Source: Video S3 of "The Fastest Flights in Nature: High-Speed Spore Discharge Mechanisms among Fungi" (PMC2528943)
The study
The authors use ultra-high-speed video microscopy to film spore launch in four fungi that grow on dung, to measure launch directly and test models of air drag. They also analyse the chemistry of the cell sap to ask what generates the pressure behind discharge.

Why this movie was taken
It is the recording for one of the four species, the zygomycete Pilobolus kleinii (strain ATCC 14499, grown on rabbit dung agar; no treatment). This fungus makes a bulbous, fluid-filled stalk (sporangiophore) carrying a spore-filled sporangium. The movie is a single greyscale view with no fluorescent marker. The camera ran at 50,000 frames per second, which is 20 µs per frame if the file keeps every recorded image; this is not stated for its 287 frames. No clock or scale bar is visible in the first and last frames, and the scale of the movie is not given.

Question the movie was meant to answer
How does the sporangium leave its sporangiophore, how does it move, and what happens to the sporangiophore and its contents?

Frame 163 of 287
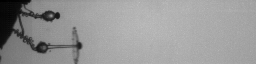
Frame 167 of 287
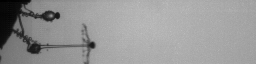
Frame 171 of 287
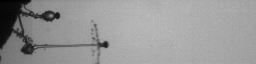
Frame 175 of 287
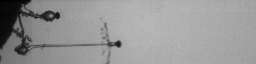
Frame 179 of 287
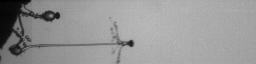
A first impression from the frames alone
The sporangium loses about 15% of its speed early, and the slowing eases once the towed sap catches up. Sporangium steps shorten from about frame 175, hold the trend through the column's break at 195 without a jump, and change little after about 213. Over the same interval the lagging skirt speeds up. Free sap droplets, much smaller and so expected to feel air more strongly for their mass, lose only about 2% over a comparable later time, although they are slower. Momentum exchange with towed sap therefore fits better than air drag. This matters for the study's question: a drag model fitted to the first part of flight would mistake sap towing for air resistance.

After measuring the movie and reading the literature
Wet tail may brake a launched spore packet
In the one launch filmed, a dung fungus's spore packet lost about 16% of its speed within about 1 ms while trailing sap, more slowing than standard air drag on the bare packet predicts; that the sap is the brake is inferred.

Pilobolus fires its sporangium on a jet of sap. What caused the slowing described here could not be tested directly: the clip holds one launch, the packet leaves view with sap attached, and none of the three other movies can serve as repeat or control.

What is seen is firm for that one launch. The packet moves at a steady 3.28 px/frame over frames 161-171, then slows to 2.75 by 213-220, a 16% loss. Different thresholds and separate tracks agree. No frames are duplicated, and of 13 free drops crossing the field after frame 222 only 3 slow while 6 speed up, which argues against a lens or timing fault. The slowing eases after frame 195 but does not stop after 213.

Figure 1c, a frame from this movie, gives about 39 µm per pixel, so speed falls from about 6.4 to 5.3 m/s. Standard drag on a bare head would give about 90-160 m/s², against a measured 670 to 1,840. The paper's text implies a different distance scale from its own bar (8 against 4.8 mm), so absolute values carry that doubt.

The slowing begins as a neck of sap appears and the skirt falls behind. The best reading is that attached sap brakes the packet, with surface tension as the link. Neck tension could be large enough, but that is a calculation with assumed values.

Whether the momentum goes into the sap, as the reader claims, or into the air through the skirt, is unresolved. For the reader: 5 of 6 beads followed throughout speed up, on average by about as much as the head slows in the same later window. Against: beads do not gain during the head's fastest loss, image volumes suggest too little strand mass, and the budget falls short. A relaxation towards the skirt's speed fits well, but quadratic drag scaled by skirt reach fits as well from frame 171 on. The reader's free-drop argument fails, since many drops speed up.

The paper does not report this. It says very little energy is lost to friction early in release, and it tests drag by range. Searches found no account of sap braking a sporangium, though older Pilobolus work was out of reach. The physics is ordinary; only this one case is documented. Several launches followed until the tail detaches would decide it.

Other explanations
1. Momentum passed mainly to towed sap, little air (the reader's): about 25%. For: 5 of 6 beads gain in the later window, mean gain similar to head loss, so balance needs strand/head mass near 0.9. Against: image volumes suggest 0.1-0.6; the strand-centroid version needs about 4.5, poorly constrained (+0.0022±0.0015 px/frame²); at mass ratio 0.5, 89% of the head's loss is left over; beads do not gain during the head's fastest loss. Volumes at 39 µm/px are weak, so it is not excluded.
2. Air drag on head plus skirt as sail is the larger share: about 35%. For: skirt drag 130-390 m/s² exceeds the head's; skirt reach peaks at 172-180 and shrinks later, as the slowing does. Against: sum too small; no detectable slowing at 161-171 although reach was already 19-22 px by 164-168 and the skirt most upright (a continuing jet push could hide it).
These two are the two loads of the best explanation and together make its 60%.
3. Pull through the central column: about 15%. No jump at frame 195, but tension could persist locally.
4. Bare-sporangium air drag with a wrong size, mass or drag law: about 15%. The paper itself finds drag models disagree; but predicted drag here is several times too small.
5. Lens, timing or tracking artefact: under 3%; remainder unknown.

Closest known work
Nearest opened: PMC2528943, the same movie; it gives launch speed, acceleration and range. Left as new: the 16% early slowing curve in one launch, and its timing against the neck and skirt. 
PMC4959704 (opened by keyword): review; Pilobolus propelled by a sap jet, air drag discussed, no sap load in passages seen.
PMC11648854 (opened by keyword): squirting cucumber jet and seed drag; no towing in passages seen.
PMC6820550 (abstract opening only): capillary recoil of a liquid filament; same general physics, no projectile.
PMC6833328, PMC2634873: not openable.

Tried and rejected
Free drops as a drag control: rejected, 6 of 13 speed up. Relaxation fit as proof of towing: rejected, the reach-scaled drogue fits equally well. From frame 165 relaxation fits better (0.033 vs 0.044 px); scaling by skirt darkness fits worse than relaxation throughout. Off-axis centroid: unusable after about frame 200, when material moves on-axis. Strand mass from darkness: wide range only. S4 bare spore: confounded by saturation. My earlier statement that the skirt was widest at 161-171 was wrong; it peaks at 172-180. Window 161-172: acceleration +0.0028±0.0024, no detectable slowing. Nine searches found no report of sap braking; closed and older Pilobolus papers were out of reach.

